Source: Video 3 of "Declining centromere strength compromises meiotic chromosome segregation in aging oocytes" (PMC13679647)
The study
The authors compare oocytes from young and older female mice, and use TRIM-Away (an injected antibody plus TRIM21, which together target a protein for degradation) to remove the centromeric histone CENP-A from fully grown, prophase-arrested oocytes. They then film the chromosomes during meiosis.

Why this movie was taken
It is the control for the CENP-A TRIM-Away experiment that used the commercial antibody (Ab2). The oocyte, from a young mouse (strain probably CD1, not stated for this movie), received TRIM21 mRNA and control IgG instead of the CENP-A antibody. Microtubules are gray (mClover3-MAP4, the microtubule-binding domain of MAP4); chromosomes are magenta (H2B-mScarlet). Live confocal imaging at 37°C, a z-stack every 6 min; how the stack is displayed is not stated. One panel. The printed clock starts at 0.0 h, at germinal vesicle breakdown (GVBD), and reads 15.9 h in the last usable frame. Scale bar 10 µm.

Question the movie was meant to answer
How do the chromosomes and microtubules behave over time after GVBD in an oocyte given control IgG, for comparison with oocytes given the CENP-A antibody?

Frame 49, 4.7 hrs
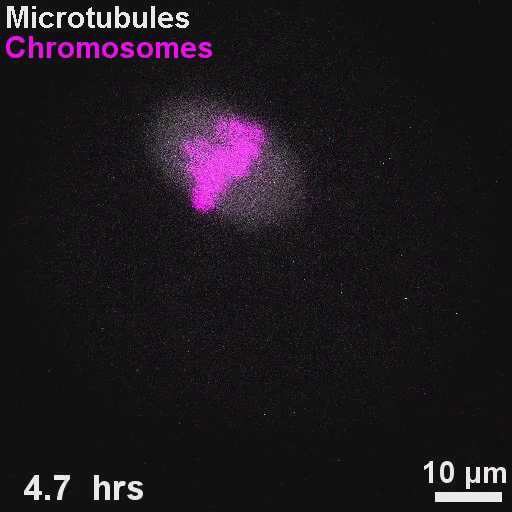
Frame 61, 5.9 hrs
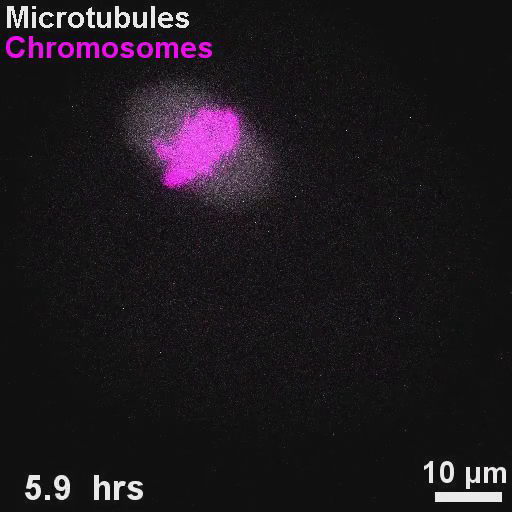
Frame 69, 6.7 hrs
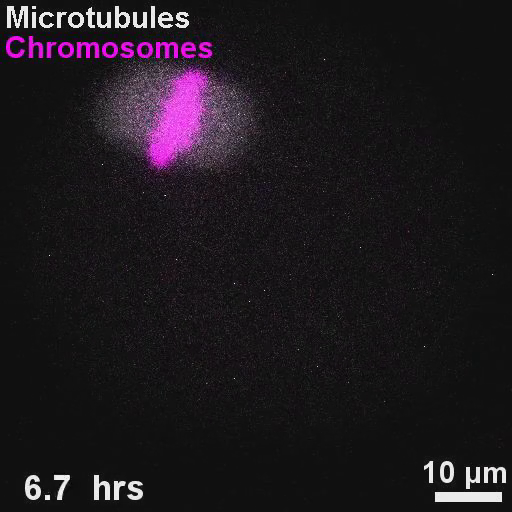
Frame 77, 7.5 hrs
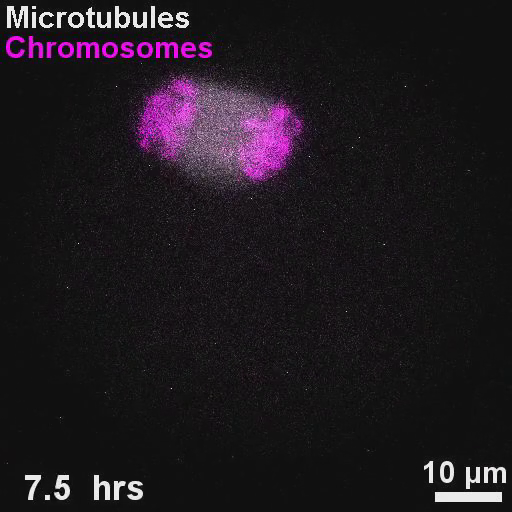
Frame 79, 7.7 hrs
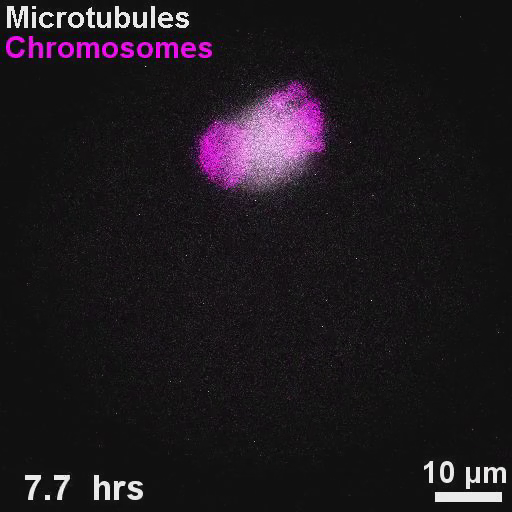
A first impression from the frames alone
The set expelled outward comes from the pole that trailed during migration. Seen: the spindle migrates with one pole leading (clearest 4.7-5.9 h), turns oblique to the cortex by 6.7 h, and separates homologs lying nearly along the cortex at 7.5 h. Following each H2B mass frame by frame from 7.6 to 8.0 h, the set at the formerly leading pole makes the large inward swing (about 8-11 µm per frame) and becomes the retained set. The set at the formerly trailing pole moves only 2-4 µm per frame and becomes the outer, presumed polar body set. The notes describe the pivot but not this exchange of pole fates. Established: in mouse oocytes, cortical signals can make spindle halves unequal and bias which centromeres face the egg pole. Inference: if fate can be reassigned in anaphase, asymmetry built up during migration need not predict which set is kept, which matters in a centromere study.

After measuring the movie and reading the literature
Leading spindle pole's chromosomes stay in egg
In 2 of 5 scorable mouse egg-cell movies, including this control, the chromosomes at the spindle pole that led the way to the cell surface appear to stay in the egg, while those of the trailing pole appear to be expelled.

Two limits come first. The movie is one flat panel every 6 min, so rotation through depth cannot be measured, and no marker tests the cause.

A mouse oocyte's first-division spindle normally travels pole-first to the cortex, and the half that arrives first is expected to be expelled. Tracked in projection, this control does the reverse. From about 4 to 6.4 h the spindle moves along its own axis, upper-left pole ahead (cosine 0.91-1.00). It then tips: the leading pole goes from about 30° to 50-68° off the outward direction. A hidden end-over-end turn is unlikely, since the axis turns at most 10° per frame and the aspect ratio stays at or above 1.35. In anaphase the formerly leading set swings 7.7, 10.2 and 10.5 µm in successive frames, the trailing set 3.5-3.9 µm. Swapping labels costs 2.1- to 3.7-fold more there and at least 13-fold more in the other frames. The swinging set forms the metaphase II plate; the other becomes a peripheral crescent.

Several measurements weaken the picture. The final sets differ by only 1-3 µm in projected radius, no bulge is seen, and the sets close up while the trailing one dims, so some of the swing is probably in depth. In-plane rolling of the oocyte cannot reverse an angle measured against the radial; rolling through depth could not be tested.

Across six movies, five are scorable. The leading set is retained in two: this control and Video 16 (partial CENP-A depletion), where the trailing set enters an obvious bulge. It is expelled in three, Videos 5, 15 and 6, two of them controls. Video 6 moves only just before anaphase. Video 4 switches leading pole. So the exchange is real as tracked but is not the rule, and CENP-A loss is not required.

The best account is late choice of pole by a tilted or near-parallel spindle, known in meiosis II, where the discarded set is not predetermined (PMC8448345). Counter to a simple copy of that rule, the retained set here was still the outer one at anaphase onset. Non-perpendicular meiosis I spindles that anchor one pole after anaphase onset are also described (PMC6168559). What remains new is following a migrating pole to its fate.

"Fate reassigned in anaphase" is partly supported: tipping began before anaphase, and in Video 16 the turn was largely made by then. Consequences for centromere bias are untested. The source passages read do not mention it; its figures were not available.

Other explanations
1) Unresolved flip through depth in frames 67-76, so the leading pole was really expelled. For: projected length falls from 28 to 23 µm, consistent with tilt. Against: aspect at least 1.35, axis steps at most 10° per 6 min. About 8%.
2) Sets confused in frames 78-81. For: 10 µm steps, separation 9.3 µm, T dims, margin only 2.1-fold at frame 80. Against: keeping labels is always cheaper; morphology is continuous. About 8%.
3) Whole-oocyte rolling. For: spindle position sweeps about 70° round the cell in frames 76-81 while the axis turns the other way. Against: an in-plane rigid roll cannot change the angle to the radial. Roll through depth could produce much of the apparent inward swing, but not decide which tracked set forms the plate. Could not be tested: texture correlation 0.07-0.3 in frames 76-81. Contributes to the path about 50%; explains the exchange alone about 8%.
4) Polar body and egg sets misassigned. For: no bulge or membrane seen in the main movie. Against: only L forms a bipolar plate; T is a peripheral crescent. About 4%.
5) CENP-A loss: not needed, since the main movie is an IgG control; it could still contribute in Video 16.

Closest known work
Nearest: PMC8448345 (opened, passages). Mouse meiosis II anaphase spindle, parallel to cortex, rotates by spontaneous symmetry breaking; neither direction nor discarded set is predetermined, though the extruded set tended to start closer to the cortex (76.4%). Same: late choice of set. Differs: meiosis II, activated eggs, no migration history. Left as new here: a meiosis I pole followed from migration to fate, in 2 of 5 oocytes against the expected outcome.
PMC6168559 (opened, passages): mouse meiosis I; cites older findings of a parallel spindle rotating 90° after anaphase; non-perpendicular cortical spindles divide asymmetrically once one pole anchors after anaphase onset (n = 13). It defines the leading pole for migration as the one entering the membrane after anaphase, which would hide an exchange.
PMC7341875 (opened, passages): leading pole-to-cortex distances; no exchange in passages read.
PMC6063951 (opened, passages): states that cortically positioned homologues in meiosis I are destined for the polar body, with denser tubulin in the cortical half. The 2 of 5 cases here do not fit that rule as tracked in projection.
PMC3179692, PMC3690527: not opened (abstract openings only).

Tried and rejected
Circle fit with a fixed threshold failed (same circle in every frame); replaced by a robust per-frame fit.
First two-set tracking was mislabelled because frame 75 had not separated ("A(left,leading)" is the right-hand set); redone from frame 76.
Cytoplasmic texture to detect roll: too little persistence at anaphase, no conclusion.
Brightening as a depth cue: rejected, because microtubules also brighten at anaphase in other movies.
Video 4: leadership passes from one pole (to frame 63) to the other (from 69); its right-hand set, expelled, is at the pole that led first and trailed later, so it counts for neither side.
Video 16: spindle passes under the printed text and has one 44° axis step at frame 68; the frames show continuous turning.
Not run because the movies do not allow it: 3D pole tracking, faster sampling, membrane marker, pole or homologue marking.

